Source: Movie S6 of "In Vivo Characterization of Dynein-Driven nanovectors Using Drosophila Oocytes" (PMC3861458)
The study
The authors inject 100 nm fluorescent polystyrene beads (fluospheres, FS) into living Drosophila oocytes and film them. The beads carry, on PEG spacers, short peptides chosen as possible binders of the dynein light chain LC8, to test whether such peptides can link a cargo to the dynein motor.

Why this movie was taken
It is part of the tests of whether microtubules matter for bead behaviour. Beads carrying a peptide from dynein intermediate chain (FS-PEG-DIC, shown red/orange to white) were co-injected with colcemid, a drug that prevents microtubule polymerisation, into an oocyte expressing Tau-GFP (green; Tau is a microtubule-binding protein). Single panel. In the paper's figures the posterior is to the right and dorsal to the top; this is not stated separately for the movie. The movie starts 20 min after injection; 1 image every 5 min, printed clock (hh:mm) from 00:20 to 01:30. Scale bar 25 µm.

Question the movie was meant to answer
When colcemid is present, where in the oocyte are the DIC-peptide beads, and does their distribution change over time?

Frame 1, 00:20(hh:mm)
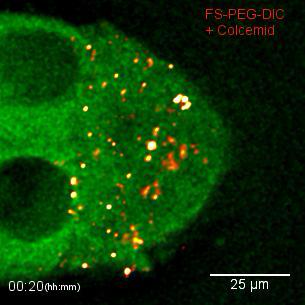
This is a Drosophila egg chamber at mid-oogenesis. The oocyte forms the rounded posterior part, and nurse cells lie anterior to it, their two huge nuclei (about 25 µm) standing out because they largely exclude Tau-GFP. Unlabelled follicle cells probably occupy the dark surround.

From other work, oocyte microtubules at this stage arise largely from the anterior and lateral cortex (PMC4943857), with plus ends weakly biased toward the posterior. Dynein walks toward minus ends, so cargo that recruits it would be expected to collect anteriorly. The DIC peptide is meant to give beads such a link through LC8. Colcemid binds tubulin and blocks polymerisation, so it tests whether bead positioning needs these tracks.

Twenty minutes after injection, Tau-GFP is diffuse and grainy, with no evident filaments or dense anterior meshwork. This fits loss of the network but is weak evidence alone, because this resolution could miss filaments. No oocyte nucleus shows at the anterodorsal corner, its usual place, in this plane; a faint Tau-GFP-poor area lies deeper, in the dorsal ooplasm. Beads are scattered as single spots and clumps, about a quarter of their signal in the anterior quarter of the oocyte and almost none at the extreme posterior. This spread could reflect injection site, diffusion, clumping or transport before the drug acted; one frame cannot separate them.

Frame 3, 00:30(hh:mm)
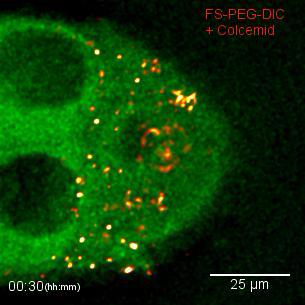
Over these ten minutes a round body in the ooplasm begins to move while the DIC-peptide beads rearrange only locally. The Tau-GFP-poor area becomes distinct by 00:25, about 12 µm across, and by 00:30 has moved about 4 µm ventrally and as far posteriorly, part of the posterior shift being shared by the nurse cell nuclei. Its size, roundness and low Tau-GFP suggest the oocyte nucleus, although no nuclear marker confirms it. In other work, microtubule loss leaves this nucleus floating free of the cortex (PMC10814754), so this would be better evidence that colcemid acted than the continuing lack of Tau-GFP filaments.

Two bright bead spots keep their place beside the lower nurse cell nucleus, and the dorsolateral cluster stays put while its compact spots become a ragged clump, so these beads are probably held by cortex, membrane or clumping. The central clumps change most: they open out by 00:25 and by 00:30 form arcs spanning roughly 14 µm along the posterior side of the Tau-GFP-poor body. The beads may be edging injected fluid, coating inclusions or simply deforming as loose clumps. The bead population does not shift toward the anterior, as expected without dynein's tracks.

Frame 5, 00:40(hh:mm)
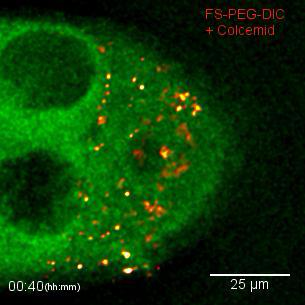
The probable oocyte nucleus keeps moving, about 5 µm further ventrally, and the oocyte still gathers its DIC-peptide beads at no pole. The central arcs break up by 00:35, and by 00:40 the beads are separate clumps along the posterior side of the Tau-GFP-poor body, with a few overlapping it. Such short-lived arcs look more like loose aggregates being deformed than a stable coat on an inclusion, though focus change could contribute. In colchicine-treated oocytes directed cytoplasmic flow stops and vesicles only diffuse (PMC5688094), so random or actin-dependent agitation is a likely driver for single beads. The body's steady course needs something more, perhaps residual microtubules pushing it, settling, or bulk displacement after injection.

Beads near the cortex move less: the dorsolateral cluster loosens into distinct spots yet stays there, and one bright spot at the ventral cortex hardly moves, suggesting trapping. A row of beads persists along the anterior margin beside the upper nurse cell nucleus; both shift posteriorly about 3 µm, so this is tissue or focal movement rather than transport. The two bright spots beside the lower nucleus fade from 00:35, so my earlier idea that they were firmly held is weaker.

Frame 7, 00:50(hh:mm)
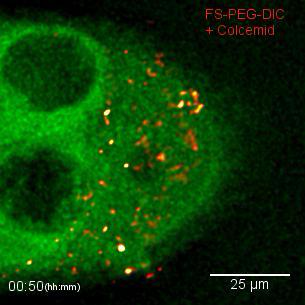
The oocyte still mixes its beads without sorting them. The row beside the upper nurse cell nucleus survives to 00:45, but by 00:50 most of it is gone, leaving a bright spot and a few dimmer ones. That row was therefore probably not a stable, minus-end-directed accumulation, although beads leaving the focal plane would look the same. The anterior quarter as a whole neither gains nor loses clearly, holding between a fifth and a quarter of the bead signal.

The Tau-GFP-poor body, probably the oocyte nucleus, continues about 3 µm ventrally, with some clumps still beside or over its posterior side. Dorsal to it, beads form a streak at 00:45 that breaks into separate spots by 00:50. This repeats the earlier making and breaking of arcs and suggests that loose clumps are deformed locally, perhaps partly by the moving body pushing ooplasm aside. Tau-GFP shows no recovering filaments. The dorsolateral cluster and the bright spot at the ventral cortex barely move, supporting cortical trapping, and the extreme posterior still has few beads.

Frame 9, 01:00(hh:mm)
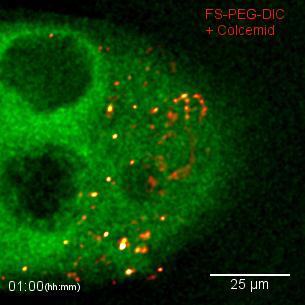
The probable oocyte nucleus travels about 5 to 6 µm further ventrally, making roughly 17 µm in the forty minutes of filming, or 0.4 µm/min, which the nurse cell nuclei do not share. Vesicles diffusing at the rate reported for colchicine-treated oocytes (PMC5688094) would cover only about 4 µm in that time, so this larger body is probably being displaced by a force or bulk shift rather than diffusing. It looks rounder at 00:55, as expected of an unanchored nucleus, although its identity remains unproven.

The DIC-peptide beads again redistribute locally, with no lasting anterior gathering. Deep ooplasmic clumps fade and disperse by 00:55, and by 01:00 a faint, smooth arc about 17 µm long curves through the posterior half. This fits loose aggregates being stretched, though its smoothness also allows beads outlining a rounded boundary; focal shifts could explain some of the fading.

The dorsolateral cluster stays in place but opens into curved rows of beads, so cortical retention probably restrains its position more than its internal arrangement. Near the ventral cortex, scattered beads give way to two brighter clumps beside a persistent bright spot, perhaps through aggregation. Two bright spots near the anterior margin persist. Tau-GFP shows no recovering filaments.

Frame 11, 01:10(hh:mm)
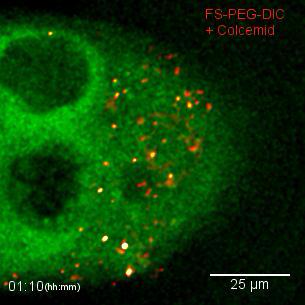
The Tau-GFP-poor body, probably the oocyte nucleus, comes to rest in the ventral-central ooplasm, while DIC-peptide beads shift along the anterior margin without gathering there. If I am following the same spots, three beads between and beside the nurse cell nuclei move together, mostly dorsally, by about 2 to 5 µm. That averages about 0.5 µm/min or less, far slower than dynein-dependent bicoid mRNA particles, which average over 0.6 µm/s (PMC5125753), although five-minute sampling would miss brief runs. A neighbouring bead deeper in the oocyte moves only about 1 µm, so the drift is not a whole-sample shift. Shared movement suggests a local displacement of ooplasm, yet directed flow stops in colchicine-treated oocytes (PMC5688094); incomplete drug action or nurse cell movement are possible causes.

The posterior arc breaks into diffuse patches by 01:05, then faint strands and clumps, so a loose aggregate now fits better than a stable boundary. The two ventral clumps I read as possible aggregation disperse or leave focus, while the brightest ventral spots stay. The dorsolateral cluster loosens in place.

Beads still overlap the posterior side of the Tau-GFP-poor body, as they did at 00:40; an intact nucleus should exclude them, so they lie above or below it, or it is not a nucleus.

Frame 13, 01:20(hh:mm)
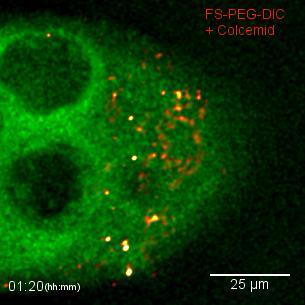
Eighty minutes after injection, the DIC-peptide beads become scarcer near the anterior margin, the opposite of dynein-driven gathering. The anterior quarter of the oocyte falls from about a fifth of the bead signal to about a tenth, while the posterior half rises to more than half. This might be real redistribution, but blurring of the posterior edge shows that focus has changed since the start, so beads may also have left or entered the plane. The row beside the upper nurse cell nucleus dims to a few spots with a faint trail. A bead beside the lower nucleus moves about 2 µm posteriorly, nearly half of it shared by that nucleus, so last interval's dorsal drift is not sustained directed transport.

In the posterior half, a clump elongates by 01:15, and by 01:20 many small clumps form curved rows around a space with ordinary Tau-GFP signal, continuous with the dorsolateral cluster. Loose aggregates may be drawn out locally, though beads outlining a vesicle-rich region or entering focus would look similar. Ventrally, scattered spots give way to a brighter clump.

The brightest beads near the ventral cortex move 1 µm or less, again suggesting trapping. The probable nucleus stays at rest, with beads still overlapping it. Tau-GFP remains filament-free, and the extreme posterior stays nearly empty.

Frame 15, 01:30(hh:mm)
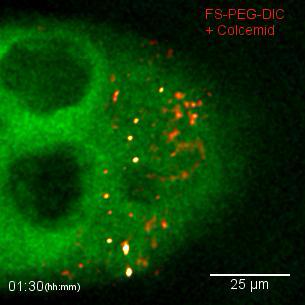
The oocyte ends the movie without having gathered its DIC-peptide beads anteriorly: 90 min after injection they are mostly in the central and posterior half, with about 15% of the signal in the anterior quarter. The curved rows in the posterior half break into irregular clumps by 01:25. By 01:30 the dorsolateral beads form compact clumps, while a faint loop about 17 µm across, open anteriorly, lies posterior and slightly dorsal to the Tau-GFP-poor body. Loose aggregates could be drawn out this way, but loops recurring here also keep a rounded boundary or vesicle-rich region possible.

Ventrally, the clump splits into separate groups, while the brightest cortical spots stay trapped. Several small spots line the margin beside the lower nurse cell nucleus, too few to count as accumulation. Beads largely clear the Tau-GFP-poor body, which stays still, so the earlier overlap does not exclude an oocyte nucleus.

Tau-GFP is still filament-free. In the paper's undrugged oocyte (Movie S2), beads with the same peptide instead line the anterior margin and the oocyte nucleus, with about four fifths of their signal in the anterior quarter by 01:30. The contrast supports a requirement for microtubules, although these are single oocytes of different genotypes.

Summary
In an undrugged mid-stage oocyte, microtubules would offer dynein tracks toward the minus-end-rich anterior and lateral cortex, as known from other work (PMC4943857). The DIC peptide should couple beads to dynein through LC8. Here colcemid has probably removed most of those tracks. Tau-GFP shows no filaments from 00:20 to 01:30, though this resolution could miss them. Better evidence is a round Tau-GFP-poor body about 12 µm across, probably the oocyte nucleus, lying away from the anterodorsal cortex. It moves about 17 µm ventrally between 00:20 and 01:00, then stays still. Microtubule loss is known to leave this nucleus floating free (PMC10814754).

The oocyte rearranges its beads without gathering them. Central clumps open into arcs by 00:30 and separate by 00:40. A row beside the upper nurse cell nucleus is present at 00:40 and mostly gone by 00:50. Arcs form again in the posterior half at 01:00, fragment by 01:10, and reappear as a loop at 01:30. Beads near the dorsolateral cortex reorganise but stay in that region, and a bright ventral cortical spot moves less than 1 µm in 70 min. Random agitation, clumping, local displacement of ooplasm and cortical trapping probably account for most of this, with focus changes contributing.

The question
With colcemid, the DIC-peptide beads are scattered through the ooplasm, mainly as clumps in the central and posterior half, near the dorsolateral and ventral cortex, and as a few spots near the anterior margin. The extreme posterior stays nearly empty. Local arrangement changes continually, but no anterior accumulation develops: the anterior quarter holds about a quarter of the bead signal until about 01:00 and only 10 to 15% from 01:15. This late decline could be redistribution or beads leaving focus. In the paper's undrugged oocyte (Movie S2), the same share rises from about 56% at 00:30 to nearly 90% at 02:05, along the anterior margin and oocyte nucleus. The movie answers the descriptive question fairly clearly, within one focal plane, and the comparison supports microtubule dependence. It rests on single oocytes, and the first 20 minutes are unseen.

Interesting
First, the probable oocyte nucleus moves steadily at about 0.4 µm/min and then stops, further than the diffusion reported for vesicles in colchicine-treated oocytes (PMC5688094) would carry it. Residual microtubules on one side, settling, or bulk displacement after injection could drive it. Confidence in the movement is high, in identity moderate, in cause low. A nuclear-envelope marker, a solvent-only injection and reorienting the chamber would test this.

Second, a loop recurs in the same posterior region at 01:00 and 01:30, despite breaking up between. Beads may outline a persistent rounded boundary, such as injected fluid or a vesicle-rich zone, or loose aggregates may be reshaped. Confidence in recurrence is moderate, in cause low. Z-stacks with membrane and yolk markers, faster imaging and actin inhibition would separate these.

Third, a bead spot stays on the dorsal side of the upper nurse cell nucleus from 00:50 to 01:25. Beads may have entered a nurse cell through a ring canal, or may lie in overlying follicle cells or leaked fluid. Its persistence is clear; confidence in its location is low. Labelling membranes and ring canals in three dimensions would locate it.

